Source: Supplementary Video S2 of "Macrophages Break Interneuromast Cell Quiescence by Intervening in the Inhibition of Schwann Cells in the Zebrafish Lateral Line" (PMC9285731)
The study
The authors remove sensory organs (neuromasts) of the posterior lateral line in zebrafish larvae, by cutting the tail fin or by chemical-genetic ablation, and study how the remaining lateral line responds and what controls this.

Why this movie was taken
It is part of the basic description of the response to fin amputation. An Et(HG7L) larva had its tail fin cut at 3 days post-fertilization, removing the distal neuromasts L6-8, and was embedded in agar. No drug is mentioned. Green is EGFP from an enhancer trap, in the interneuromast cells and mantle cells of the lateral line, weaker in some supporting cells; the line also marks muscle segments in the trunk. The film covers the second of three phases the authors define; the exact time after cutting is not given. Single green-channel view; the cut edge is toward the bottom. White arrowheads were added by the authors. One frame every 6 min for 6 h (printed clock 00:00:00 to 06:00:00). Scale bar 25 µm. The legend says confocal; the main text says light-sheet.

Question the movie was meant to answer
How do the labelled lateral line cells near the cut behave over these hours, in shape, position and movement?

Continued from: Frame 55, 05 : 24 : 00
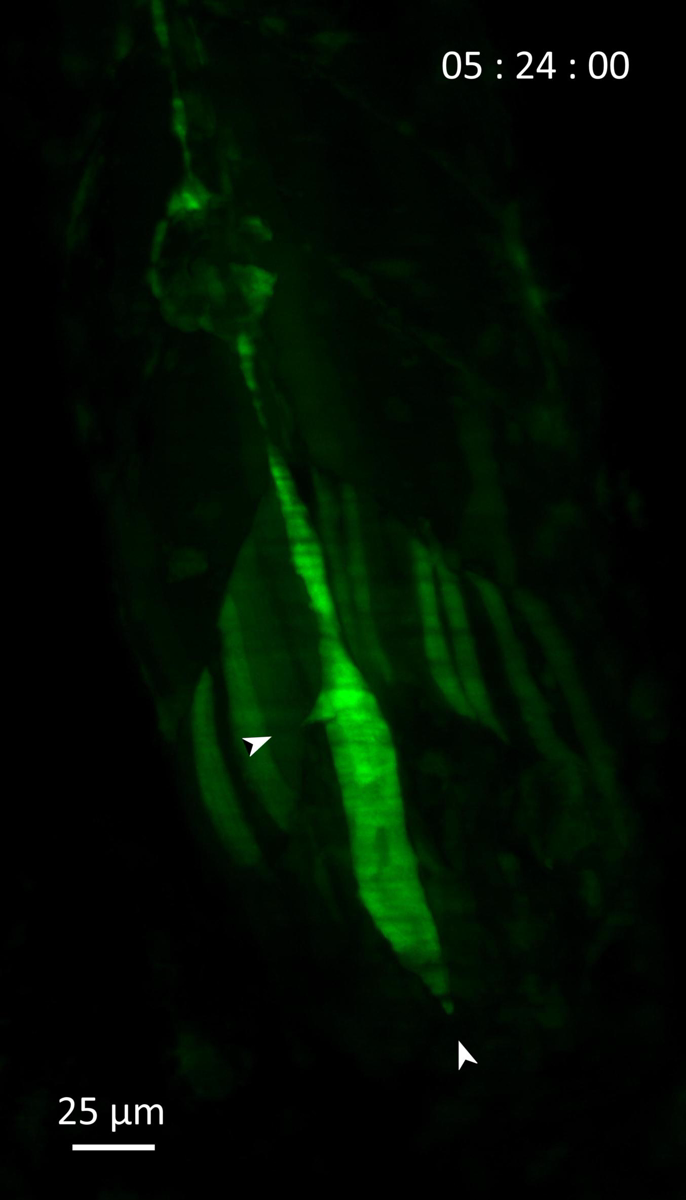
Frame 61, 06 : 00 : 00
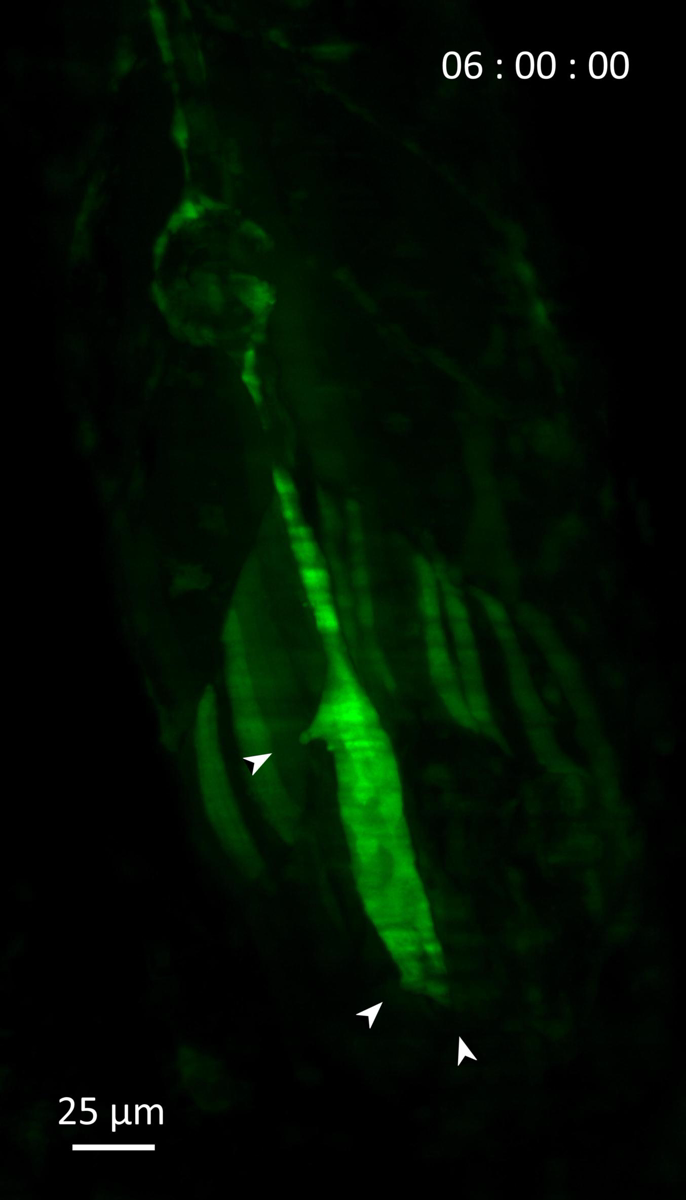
A second leading cell, or a second part of the same front, joins the apical one, and the group ends without gaining ground. The beaded process thickens into a continuous taper by 330 min, so the slim reach had probably filled with cytoplasm. A corner appears beside it at 342 min and grows into a lobe. By 354 min two processes lie side by side, separated by a dark cleft that may be a cell boundary, though scan banding exaggerates the breaks. The original one then shortens, leaving a ragged, two-cornered front. The tip ends a few micrometres farther from the cut although the muscle fibres moved some 3 to 5 µm toward it, a real retraction of about 6 µm.

The follower's hook persists throughout, gaining a knobbed end by 348 min while moving with the muscle. The strand loses its labelled continuity: the gap between the stump on the neuromast and the neck's tapered rear widens to about 11 µm. The mantle ring, stump and muscle stay as bright and sharp as before, so focus is a poor explanation; the thread has probably thinned beyond detection or parted.

Over six hours, the cells show continual protrusion, reversible reaching and internal rearrangement, with little evident sustained migration and no resolved division.

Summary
Mantle and interneuromast cells left by the migrating primordium remain after fin amputation and can respond where the line now ends; after other distal ablations, surviving interneuromast cells migrate tailward and proliferate (PMC4823859). Here they already form a column over 150 µm long at 0 min, tied by a thin strand to the last neuromast; how it formed is not shown. Its leading cells repeatedly extend and lose processes: a fork by 12 min, a 7–8 µm reach at 108 min, and a narrow 8–10 µm process at 168–180 min. The front then withdraws about 15 µm by 228 min, regains roughly half by 276 min, and ends ragged and two-cornered at 360 min. Followers also make brief side projections, and one at the rear shoulder is present from 288 min, with a lull at 306 min, to the end. The rear slims into a neck behind a distinct broad distal group. Protrusion with weak adhesion and reversible contraction probably explains the cycles. The strand thins to a beaded thread and loses its labelled continuity late, with a gap of about 5–6 µm at 324 min and 11 µm at 360 min.

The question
The cells stay grouped, constantly change shape and probe from the front and flanks, but do not migrate steadily toward the cut. Shape and protrusion are answered clearly by the fronts at 0, 66, 132 and 360 min and the side hook at 360 min. Movement is answered partly. From 0 to 360 min the tip shifts about 16 µm, but labelled muscle shifts about 27 µm and the neuromast about 24 µm, so most of the apparent travel is shared by the tissue and the tip ends roughly 7–10 µm behind both. Measured from the neuromast, the tip gains roughly 7–10 µm during the reaches at 108 and 186 min and loses it each time. Neither reference shows sustained advance. Individual cell paths and division cannot be resolved without nuclear or membrane labels.

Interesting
First, the rear-shoulder projection (288–360 min) outlasts the others and points sideways. Shoulders also appeared near the same place beside the muscle fibre ends at 78–90 and 120–138 min. One follower may be polarised independently of the leaders, or a local attachment may hold cells there. I am confident it persists, but not that it is one cell; mosaic membrane labelling with an actin reporter would test this.

Second, the front withdraws about 15 µm (180–228 min) and then re-extends. This suggests contraction after poor adhesion, with moderate confidence because focus may contribute. Volumetric imaging with actin and myosin reporters, then local myosin inhibition, could test it.

Third, the distal group may be separating from the line behind it. The muscle beside the neck moves only about 5–6 µm farther from the neuromast by 132 min, and that separation has shrunk to about 3 µm by 360 min, yet the gap in the strand is widest then. Passive tissue stretch therefore does not explain the loss well; cells drawing away into the neck and the neuromast stump is a better guess. Confidence is moderate that labelled continuity is lost, since mantle ring and muscle stay bright, but low that no thin link remains. A membrane label with strand cutting to measure recoil would test this.

